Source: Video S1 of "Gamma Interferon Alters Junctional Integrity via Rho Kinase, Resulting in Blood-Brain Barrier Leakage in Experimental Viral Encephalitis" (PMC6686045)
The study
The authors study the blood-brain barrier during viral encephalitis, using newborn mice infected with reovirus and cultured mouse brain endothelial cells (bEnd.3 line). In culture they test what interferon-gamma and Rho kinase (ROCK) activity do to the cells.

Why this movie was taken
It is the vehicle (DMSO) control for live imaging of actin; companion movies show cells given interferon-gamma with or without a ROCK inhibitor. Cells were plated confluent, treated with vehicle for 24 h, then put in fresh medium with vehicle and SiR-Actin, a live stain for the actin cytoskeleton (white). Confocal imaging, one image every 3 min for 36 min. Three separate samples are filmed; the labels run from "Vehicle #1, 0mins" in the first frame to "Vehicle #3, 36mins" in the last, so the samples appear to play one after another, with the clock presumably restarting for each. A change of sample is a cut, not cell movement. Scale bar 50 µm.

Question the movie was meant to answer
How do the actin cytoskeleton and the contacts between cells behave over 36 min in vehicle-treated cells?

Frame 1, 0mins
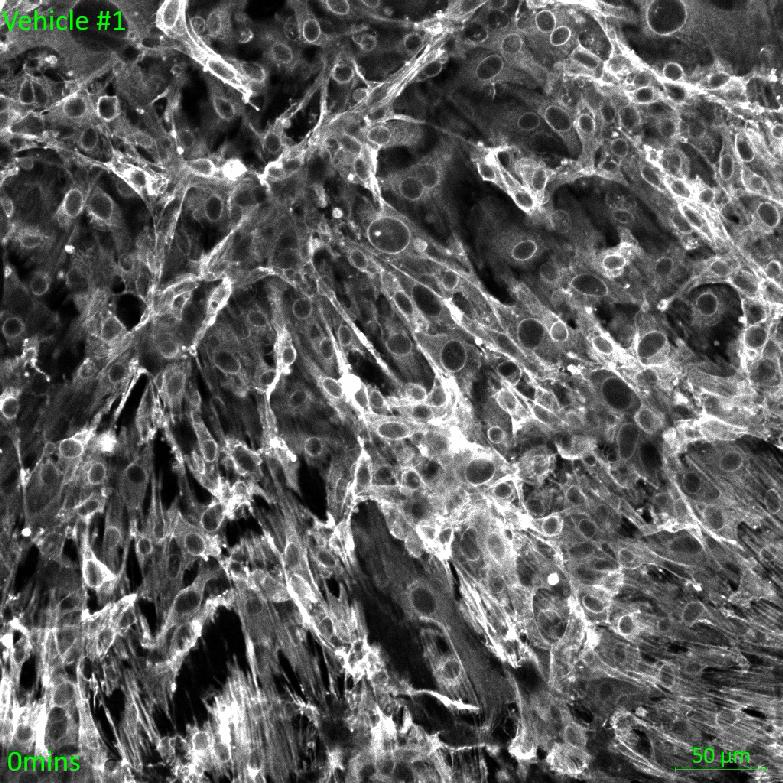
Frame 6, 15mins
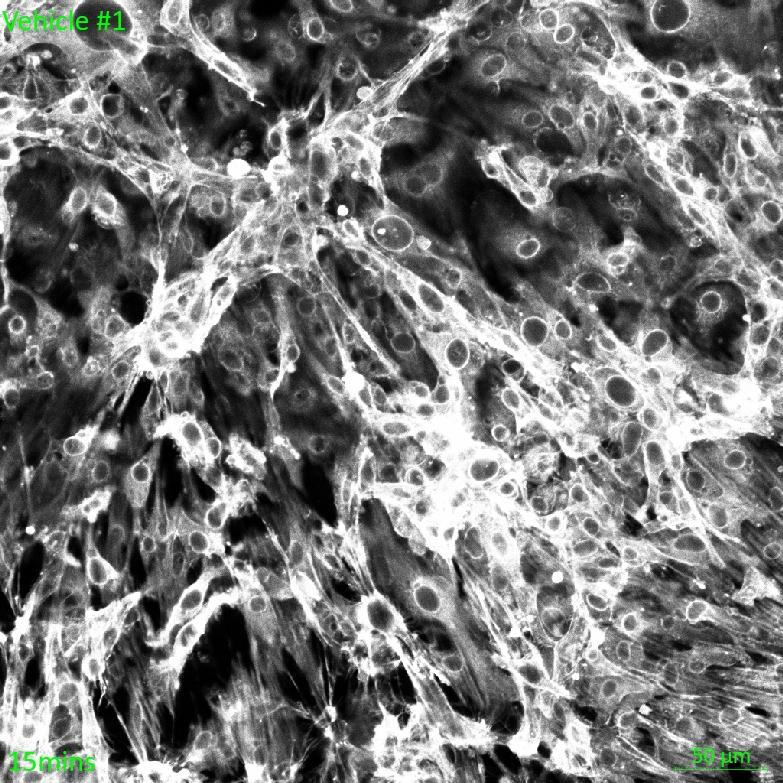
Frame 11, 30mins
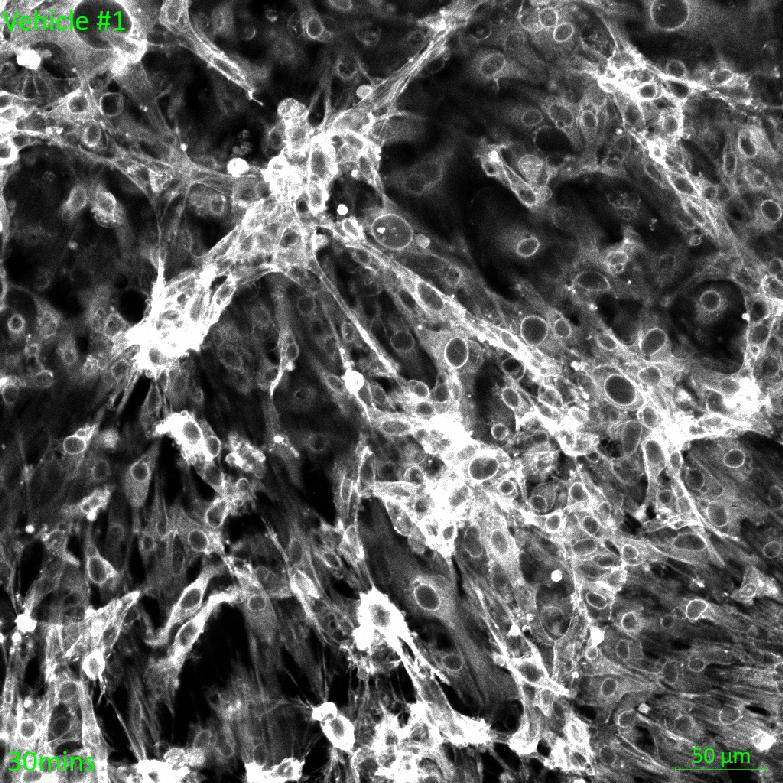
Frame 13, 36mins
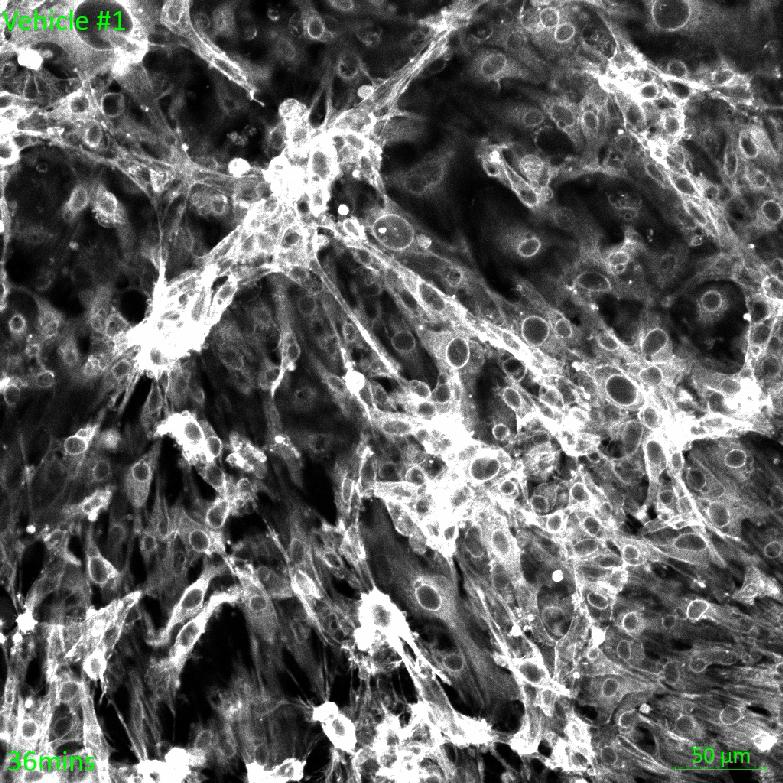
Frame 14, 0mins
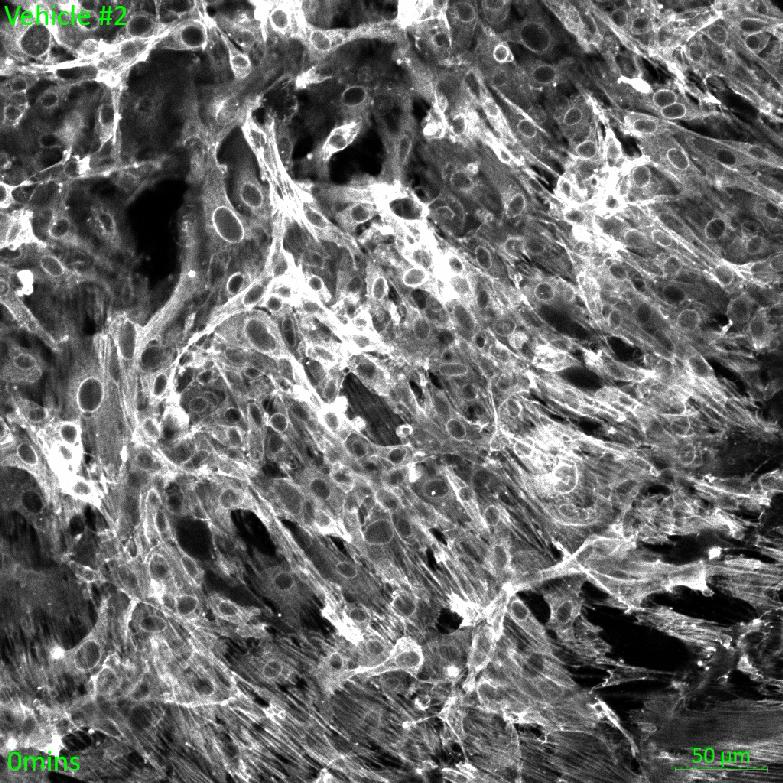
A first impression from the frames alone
Vehicle-treated cells abruptly turn from dark and thin to compact and actin-rich while neighbours stay still. The same sequence recurs in independent samples: a weakly stained area gains ragged actin edges, draws in within a few images, and ends as a very strongly stained body, often with a nucleus-sized dark centre and radiating strands. Both shape and stain change, which uptake alone does not explain. Possible causes are local contraction, early death with membrane leak that suddenly admits the dye, or extrusion from the layer. A background rate of such events in controls would matter for reading any treatment effect.

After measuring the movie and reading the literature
Control cells fill with dye, then everything stops
In the untreated-control movie, scattered blood-vessel cells suddenly fill with the actin dye, some of them pulling in as they do, and all three filmed fields end up almost motionless, which looks more like injured cells than a calm, healthy control, although no test for cell death was made.

What cannot be settled comes first: nothing in these files tests whether a cell is dead, leaky or pumping out dye.

The first reader's cells are real. In all three vehicle fields, dark cells abruptly take up stain, and some draw in ragged edges within 6-15 minutes and end as compact bright bodies. Boxed examples rise 1.2- to 2.2-fold relative to the field. A detector finds 34 step-up patches in three vehicle fields and 13 in six treated fields. Viewing all of them (unblinded), about 12 of the 34 clearly retract; about 22 mainly fill in place, often outlining a nucleus. Of the 13 treated patches, about 11 are moving cables, gap edges or debris, and 2, both with ROCK inhibitor, resemble filling. So the common event is filling, with contraction in a minority. One further flat cell filled and gained a nuclear rim without shrinking.

The wider fact is that all three control fields stop moving; none of six treated fields does. Late in filming, 15-minute decorrelation is 0.015-0.019 in vehicle against 0.17-0.45 in treated fields, and 0.005-0.007 against 0.05-0.15 at a coarser scale. The measures do detect motion early in vehicle, so they are not blind there. Three results limit the story. Random vehicle boxes finish as still as event boxes (0.996), so arrest is not peculiar to filling cells. Early coarse-scale motion in vehicle overlaps that with ROCK inhibitor. Initial brightness hardly predicts stillness.

I infer, at even odds, that control cells were being injured during or before imaging and let in dye as they failed. Living cells whose efflux falls, in a layer stiffened by dye or light, is the main alternative. SiR-actin needs efflux block in one cell line and is toxic in another, but companion wells described as having the same dye stay mobile. Why vehicle wells differ is unknown.

The paper's Fig 8 prints vehicle sample 1 and outlines gaps only. Fig 7 shows separate fixed-cell and permeability work at 48 h, which this finding does not address. The passages read do not mention these events or live-culture viability. If the control fields are arrested, their lack of new gaps is weak evidence of calm. Brightness steps in the vehicle and interferon movies, one mid-scan, also weaken fluorescence rise as a readout of contraction.

Next: dead-cell dye, efflux blocker, myosin inhibitor and z-stacks in randomised wells.

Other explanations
Dye entry or actin labelling rising in living cells (falling efflux, dye saturation), with dye- or light-induced stiffening of the layer, 0.2. For: most patches only fill; SiR-actin needs an efflux blocker in one line and is toxic in another. Against: treated wells, described as getting the same dye and interval, stay mobile in 6 of 6 fields.

Local actomyosin contraction of living cells, 0.15. For: about 12 of 34 patches retract, with radiating strands. Against: cannot explain about 22 of 34, or the arrest.

Live-cell extrusion, 0.1. For: compact bodies, e.g. on the cable. Against: no closing neighbour ring seen; no z data.

Focus change, 0.05. For: rims, no z-stack, so the first reader's refuting test is not excluded for every body. Against: visible strand retraction, neighbours keep focus.

Uniform uptake or display scaling alone: under 0.05; real but cannot give local filling with shape change.

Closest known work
Nearest: PMC12684325 (opened, passages): SiR-actin is sub-micromolar toxic in HeLa but not MCF-7, needs verapamil (efflux block) to label U-2 OS efficiently, and can induce non-physiological actin. Same dye, and a reason why cells can stay dark; differs in cell line and in describing no sudden filling. What is left as new: the cell-by-cell filling, partly with retraction, and arrest of 3 of 3 control fields in bEnd.3.

PMC12727941 (opened, passages): cytoplasmic F-actin rises briefly, then disassembles in ferroptotic HT-1080, also followed with SiR-actin. Same: actin signal rise in dying cells. Differs: inducer, hours, disassembly.

PMC12571905 (opened, passages): crowded low-energy epithelial cells shrink and are extruded alive. Differs: ours stay in place and stop.

PMC6686045 (source, opened): same movies; these events not reported in what I read.

PMC10657445 (abstract only): membrane permeabilisation follows metabolic death in necrosis.

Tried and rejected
'Event cells alone freeze': rejected; random vehicle boxes end equally still, 0.996.
'Vehicle barely moves from the start': narrowed; true at fine scale, but early coarse-scale values overlap ROCKi.
'Bright cells at time 0 are the immobile ones': rho 0.06-0.17, rejected.
'Contraction is the rule': about 12 of 34 patches, rejected.
Duplicate late frames: rejected, registered r 0.995-0.997 with independent noise.
Ring detector as nuclear count: misses most; used only as contrast.
Raw brightness across time: not comparable.
Eight literature searches found no report of this sequence in endothelial controls.

